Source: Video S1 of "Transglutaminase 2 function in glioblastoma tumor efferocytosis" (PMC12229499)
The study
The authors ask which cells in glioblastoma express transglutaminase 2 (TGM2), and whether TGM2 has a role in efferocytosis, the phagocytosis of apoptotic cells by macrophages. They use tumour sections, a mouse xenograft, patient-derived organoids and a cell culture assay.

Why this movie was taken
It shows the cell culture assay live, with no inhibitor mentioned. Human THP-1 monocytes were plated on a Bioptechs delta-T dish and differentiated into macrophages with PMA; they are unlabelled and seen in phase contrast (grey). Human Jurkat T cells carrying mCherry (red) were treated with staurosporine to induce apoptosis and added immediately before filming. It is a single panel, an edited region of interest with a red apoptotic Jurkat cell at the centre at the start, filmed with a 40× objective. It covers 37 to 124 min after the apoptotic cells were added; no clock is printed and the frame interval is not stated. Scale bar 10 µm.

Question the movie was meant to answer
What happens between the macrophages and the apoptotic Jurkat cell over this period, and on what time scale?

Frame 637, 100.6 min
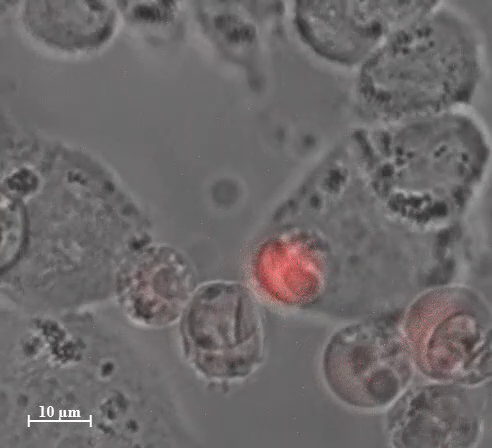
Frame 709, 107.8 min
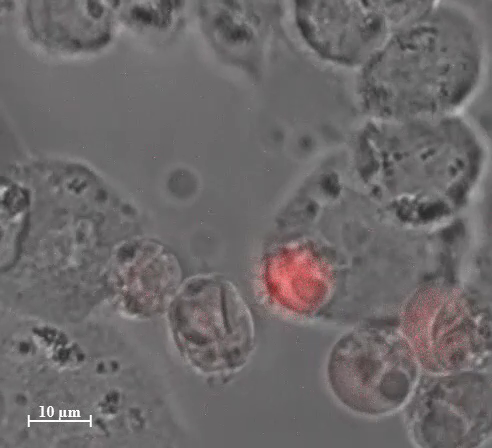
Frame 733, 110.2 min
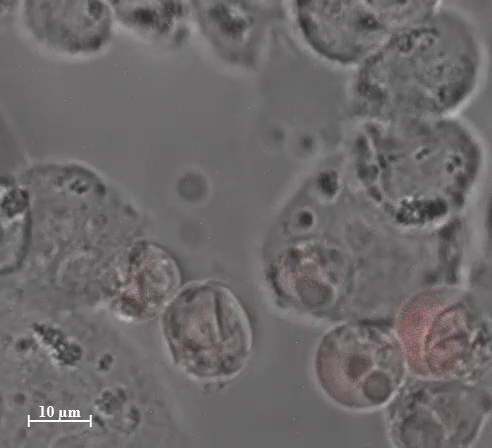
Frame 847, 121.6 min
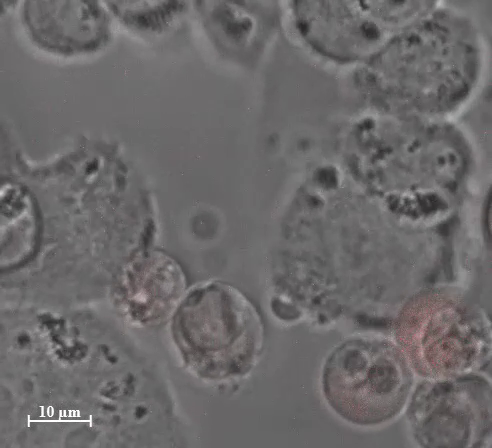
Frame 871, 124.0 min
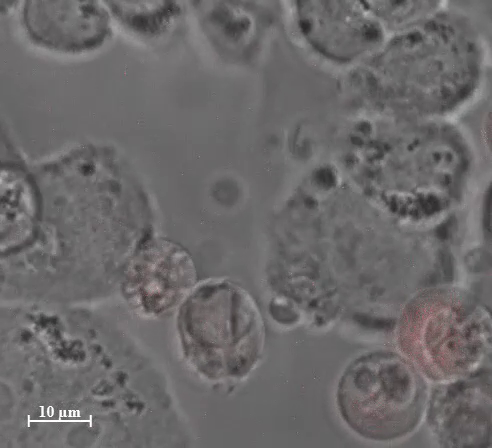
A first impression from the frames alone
The enclosed corpse loses almost all mCherry within 0.6 min or less, with no matching rise in the macrophage. Seen: the corpse is bright through 109.6 min and about 90% dimmer at 110.2 min. A faint residue is gone by about 112 min. Neighbouring weakly labelled cells keep their signal, and the macrophage cytoplasm does not visibly brighten. The corpse outline and inclusion are still recognisable at 110.2 min. Known: mCherry resists acid quenching, and a sealed phagosome should retain released protein until proteolysis, which is normally slower. Inference: the corpse membrane ruptures while its compartment is open to the medium, a leaky or unsealed cup. Alternatives are fast dilution into the macrophage below detection, or secondary necrosis that only coincides with enclosure. Either way, loss of label would not equal digestion, which matters for assays that read mCherry loss as clearance.

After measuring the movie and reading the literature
Dying cell empties abruptly while being eaten
In one filmed case, a dying cell that a macrophage appears to be swallowing loses about nine tenths of its red protein between two pictures 36 seconds apart and then falls apart, and the protein does not show up in the macrophage, so it more likely leaked out than was digested.

One event, one movie; no test here can show whether the cup was sealed. With that first, what is seen is clear. Over about an hour a bright mCherry Jurkat corpse comes to lie within the rim of a flat THP-1 macrophage, and then it empties. The file repeats each image about six times, so true sampling is one image per 0.6 min. In one image step red falls from 75 to 6.8 units and in the next to 1.6, near background: 91%, then about 98% lost, against step scatter of 2.8%. Four other labelled Jurkat cells, tracked singly, never fall by more than 24% over a comparable window; 0 of 4 show the step. One of them does pale by that 24% near 121.8 min, unexplained. Phase stays in focus, so shutter, focus and splice artefacts are unlikely.

The order is informative. At 110.2 min the outline and inclusion are still there though the red is nearly gone; at 110.8 min the contents have broken up; by 112-115 min only granular debris remains at the macrophage margin. Label loss comes before structural collapse.

Had the protein stayed in a sealed compartment or spread through the macrophage, red there should rise by about 15 units per pixel. It changes by -0.4. Synthetic signal added and recompressed shows 10% of the loss would register; 3% would not and 5% barely would. The macrophage baseline also drifts down by about 1 unit later, so I claim no more than that less than about a tenth stayed. Very fast digestion fits poorly: mCherry is reported stable at low pH and protease-resistant, and a worm phagolysosome cargo lasted 86 min. Oxidative bleaching is untested.

I infer escape to the outside (about 75%), most simply through an unsealed cup (about 50%). Fusion of a sealed phagosome with the surface, known as eructophagy, is the nearest published process, though reported for primary macrophages rather than lines. Spontaneous secondary necrosis may be the trigger; four dim free cells are a weak control. Whether the macrophage causes the rupture is untested.

The paper cites this video for digestion by 2 h; no text passage, Fig. 5, Fig. 6, S2 or S4 panel, or legend examined reports the loss. Its quantitative assay uses pHrodo, so its inhibitor result is not directly undermined. What is left as new is a single case: a whole corpse emptying in one step during engulfment. An impermeant dye in the medium, a macrophage membrane marker, second-scale imaging and macrophage-free Jurkat cells would decide it.

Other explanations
(a) Spontaneous secondary necrosis coinciding with an open cup, about 25% as trigger; overlaps the main account, since the escape route is the same. FOR: apoptotic cells lose dextran cargo at lysis (PMC8720079). AGAINST: 0 of 4 free cells step down, weak because few and dim, and they may already have leaked earlier. (b) Sealed phagosome discharging to the surface, eructophagy-like, about 15%. FOR: published sudden loss of soluble contents to the outside, not the cytosol (PMC9163141). AGAINST: that paper saw such events in primary macrophages and not in immortalised macrophage-like lines, and here the corpse must also burst. (c) Spill into macrophage cytosol, about 7%: expected rise of about 15 units absent. (d) Destruction, quenching or proteolysis in a sealed phagosome, about 15%. AGAINST: over 90% within 36 s; mCherry stable at low pH; an mCherry cargo in C. elegans took 86 min to vanish. Hypochlorite or other oxidative bleaching untested. (e) Focus, shutter, splice or bleaching artefact, under 3%: neighbours and phase keep their appearance.

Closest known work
Nearest: PMC9163141 (opened in passages; eructophagy). Same: sudden loss of soluble phagosome content to the outside, not to the cytosol, with particulate cargo kept. Differs: mature phagolysosomes of primary macrophages with particles. Left as new: a whole mammalian apoptotic corpse emptying in one step and then breaking up during engulfment by a THP-1 macrophage, n = 1, route unproven. Others opened in passages: PMC11581207, C. elegans corpse membrane breakdown inside a phagolysosome, but cargo stays in the lumen and mCherry vanishes after 86 min. PMC11024195, Jurkat/THP-1 bait with mCherry, label persists after uptake. PMC8720079, dextran lost at secondary necrosis, no phagocyte. PMC6288192, Jurkat and THP-1 secondary necrosis, no engulfment. PMC8585483, constriction and popping of gel targets, no rupture. PMC4878183, extracellular digestion of dead adipocytes, no abrupt emptying in passages read. PMC7612538, Drosophila efferocytosis, no rupture in passages read.

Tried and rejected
Resolving the drop within 727-733: impossible, frames within each group are copies. Outward plume or macrophage rise: none detected; none expected for a plume at 36 s. Group-box neighbour traces were inadequate: box A shows a fall near 60-63 min, which single-cell tracking does not (largest fall 13%). Late paling of the lower-right free cell C near 121.8 min is real but only 24%, much smaller than 98%, cause unknown. Literature for abrupt whole-corpse emptying during mammalian efferocytosis: not found in ten searches; not proof of absence.

